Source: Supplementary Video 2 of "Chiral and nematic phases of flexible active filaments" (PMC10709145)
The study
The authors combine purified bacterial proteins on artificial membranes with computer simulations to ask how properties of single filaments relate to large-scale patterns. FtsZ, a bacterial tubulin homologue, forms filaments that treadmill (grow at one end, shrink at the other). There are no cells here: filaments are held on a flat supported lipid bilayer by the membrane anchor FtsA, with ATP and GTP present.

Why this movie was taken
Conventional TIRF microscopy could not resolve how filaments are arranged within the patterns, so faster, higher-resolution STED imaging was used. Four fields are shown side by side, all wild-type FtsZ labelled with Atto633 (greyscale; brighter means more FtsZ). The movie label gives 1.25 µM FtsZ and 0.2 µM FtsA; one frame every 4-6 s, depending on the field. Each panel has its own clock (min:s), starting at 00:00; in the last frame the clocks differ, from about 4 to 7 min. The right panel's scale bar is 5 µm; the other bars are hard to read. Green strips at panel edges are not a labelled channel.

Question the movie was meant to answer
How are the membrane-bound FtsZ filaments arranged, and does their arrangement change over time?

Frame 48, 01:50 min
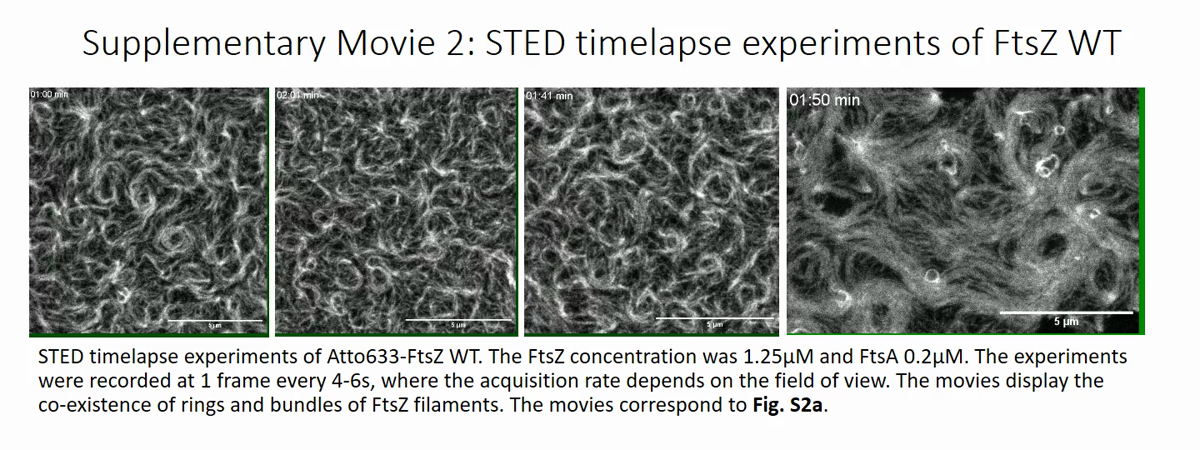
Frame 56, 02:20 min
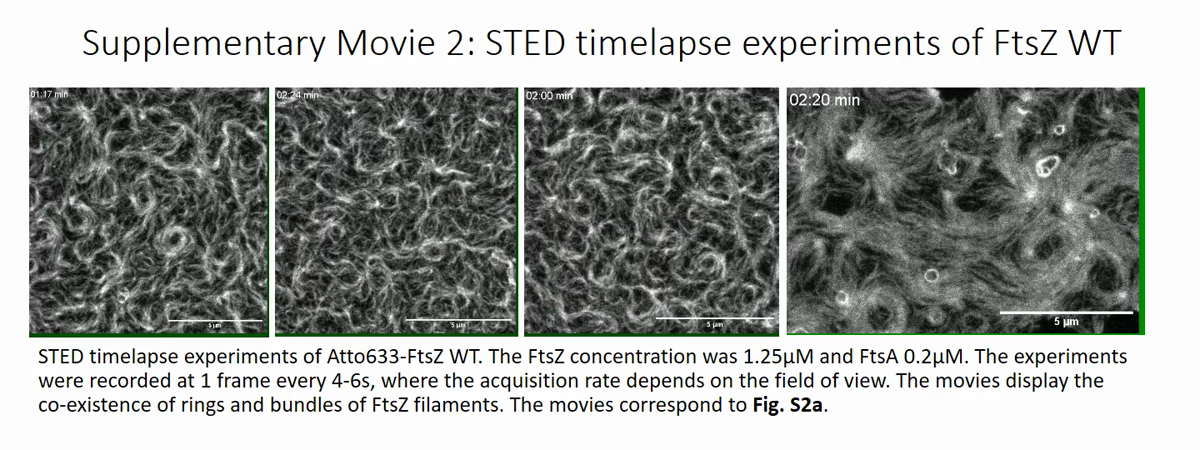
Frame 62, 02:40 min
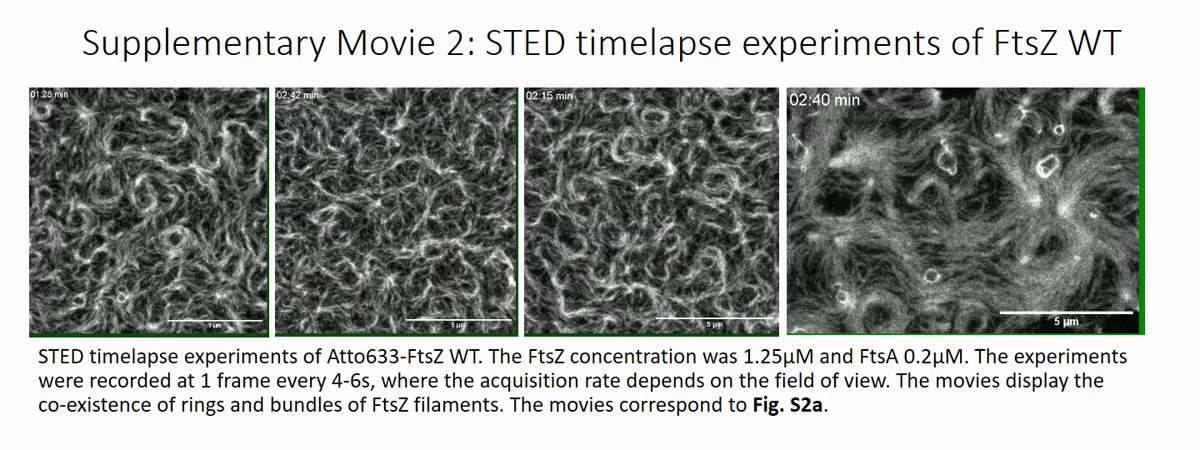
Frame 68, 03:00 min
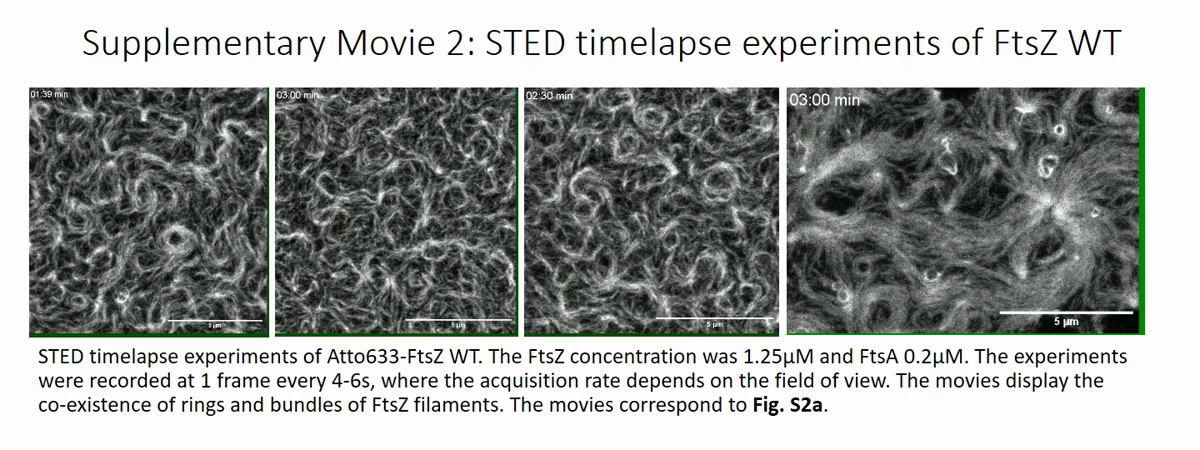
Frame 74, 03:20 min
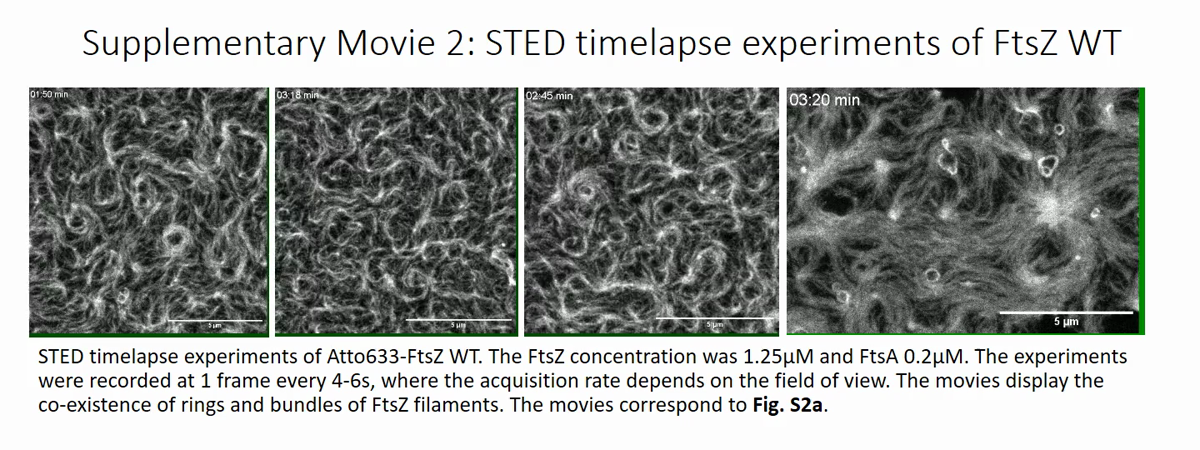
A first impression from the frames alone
Two bright foci approach and fuse into one aster-like focus. Seen: two foci about 1.5 µm apart at 2:20 close to about 0.65 µm by 3:00 and form one compact patch with radiating strands by 3:20. Nearby membrane loops stay put, so stage drift is excluded. Inference: the filament population between the foci is probably renewed asymmetrically, so the foci move without being carried as solid bodies. If both are polar asters, fusion is notable because two like centres need the opposed or splayed region between them to be removed. The background mentions treadmilling but gives no attraction between foci.

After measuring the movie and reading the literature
Two bright FtsZ foci merge into one
In one clear case on an artificial membrane, two bright gathering points of the bacterial protein FtsZ drift together and join into a larger patch; why they meet was not tested successfully, and such points were not shown to attract each other.

Two things the finding needs could not be shown: the direction in which filaments flow at the foci, and any general attraction between foci. Flow tests failed their controls. The pair census is compatible with zero: of 8 close pairs of strong foci, five approached and two separated, with mean changes within about one standard error at 1-2 um; a looser detector even found pairs under 1 um separating on average.

What is seen is one clear event in one STED field. Two bright FtsZ foci close from 1.68 um at frame 53 to 1.49 at frame 56, 0.65 at frame 68 and 0.42 at frame 71, with one dominant maximum at frame 74. An earlier approach from frame 41 is likely, but the right focus dims near frame 50. Both foci move, and both remain bright until contact, so this is not simply one dying beside another. An immobile spot excludes drift, and saturation is negligible. Signal in the merged patch exceeds the earlier pair by one measure, but background changes and a core-only measure does not, so pooling of material is suggestive.

Joining is also not final: two maxima reappear at frames 77-80 and the head moves on. 'Aster-like' rests on the eye; my radial-alignment score was tangential or near zero at the merged patch, with no blob control.

The best explanation, inferred at about 50%, is that dense heads of treadmilling bundles met and pooled where streams converged. Other heads are present, and some move in the vortex's sense, although the left focus does not. Published turnover of roughly 5-15 s makes pattern motion more plausible than solid transport, as the first reader proposed, but turnover at these foci was not measured.

No clear repeat was found in three other movies. One doubtful case in Video 1 at 2.0 uM can equally be one spot fading while another brightens, and most foci there barely move.

Timing needs care: the clock gives 10 s per image, the caption 4-6 s, and Extended Data Fig. 2a about 34 s for the same field, an eightfold uncertainty in speed.

The source passages and figures examined do not report fusion; one inset of Extended Data Fig. 2a clips the junction. The nearest opened paper is the source itself, with comets and bundles; only this single tracked joining is left as new. The 2014 founding pattern paper could not be opened. This is a modest observation, useful chiefly as a reason to survey many pairs.

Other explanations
(1) Polar asters that attract or coarsen: ~12%. For: one fusion; strict detector, 5 pairs approach and 2 separate of 8. Against: mean change -0.037 +- 0.033 um/frame at 1-1.5 um (n=11) and -0.016 +- 0.024 at 1.5-2 um (n=28), both compatible with zero; the only strong negative bin (0-1 um, -0.254, n=2) is probably this event. Looser detector: 17 approach, 11 separate of 35, but at 0-1 um pairs separate, +0.078 +- 0.039 (n=27). Track ends near another focus, 4 of 20, match starts near another, 3 of 19. Winding and radial score do not support asters. (2) Passive carriage by the vortex rim and chance meeting: ~23%; fits the right head, not the left. (3) One focus dissolves while the other brightens in place: ~5% here, because both remain bright and move to contact, but live for the TIRF case. (4) Drift, focus, splice or saturation: ~2%; repeated frames are display padding. Remaining ~8%: none of these, for example brief crossing of two heads, which the later re-splitting permits.

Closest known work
Nearest opened: PMC10709145 (source; same movie): comets, moving bundles, rings turning into bundles and back, filament-pair alignment. Left as new: only one tracked event in which two bright heads join. PMC11473364 (opened at passages): FtsZ treadmilling dissolves misaligned filaments and heals nematic defects; no focus fusion in passages read. PMC6917738 (opened at passages): FtsZ-ZapA flows and turnover; no focus fusion found. Search openings only: PMC6171965 and PMC5316839 (actin asters, different mechanisms), PMC5979038 (chiral FtsZ vortices). PMC4019675, the 2014 FtsA/FtsZ pattern paper, could not be opened and may describe merging streams.

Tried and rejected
Vortex angular correlation: dominated by static structure. TIRF radial flow: inward also at vortex and random sites, peaks hit the search limit. Director winding: unstable (-0.5 to +1) and radial score often tangential; synthetic controls passed but image order is low and no blob control was run. First pair census: contaminated by the panel edge, equal counts 54/54, replaced by a check. Not run: polarity readout (needs single-molecule data), flow into foci at adequate frame rate, census in the other three STED fields, L169R comparison.

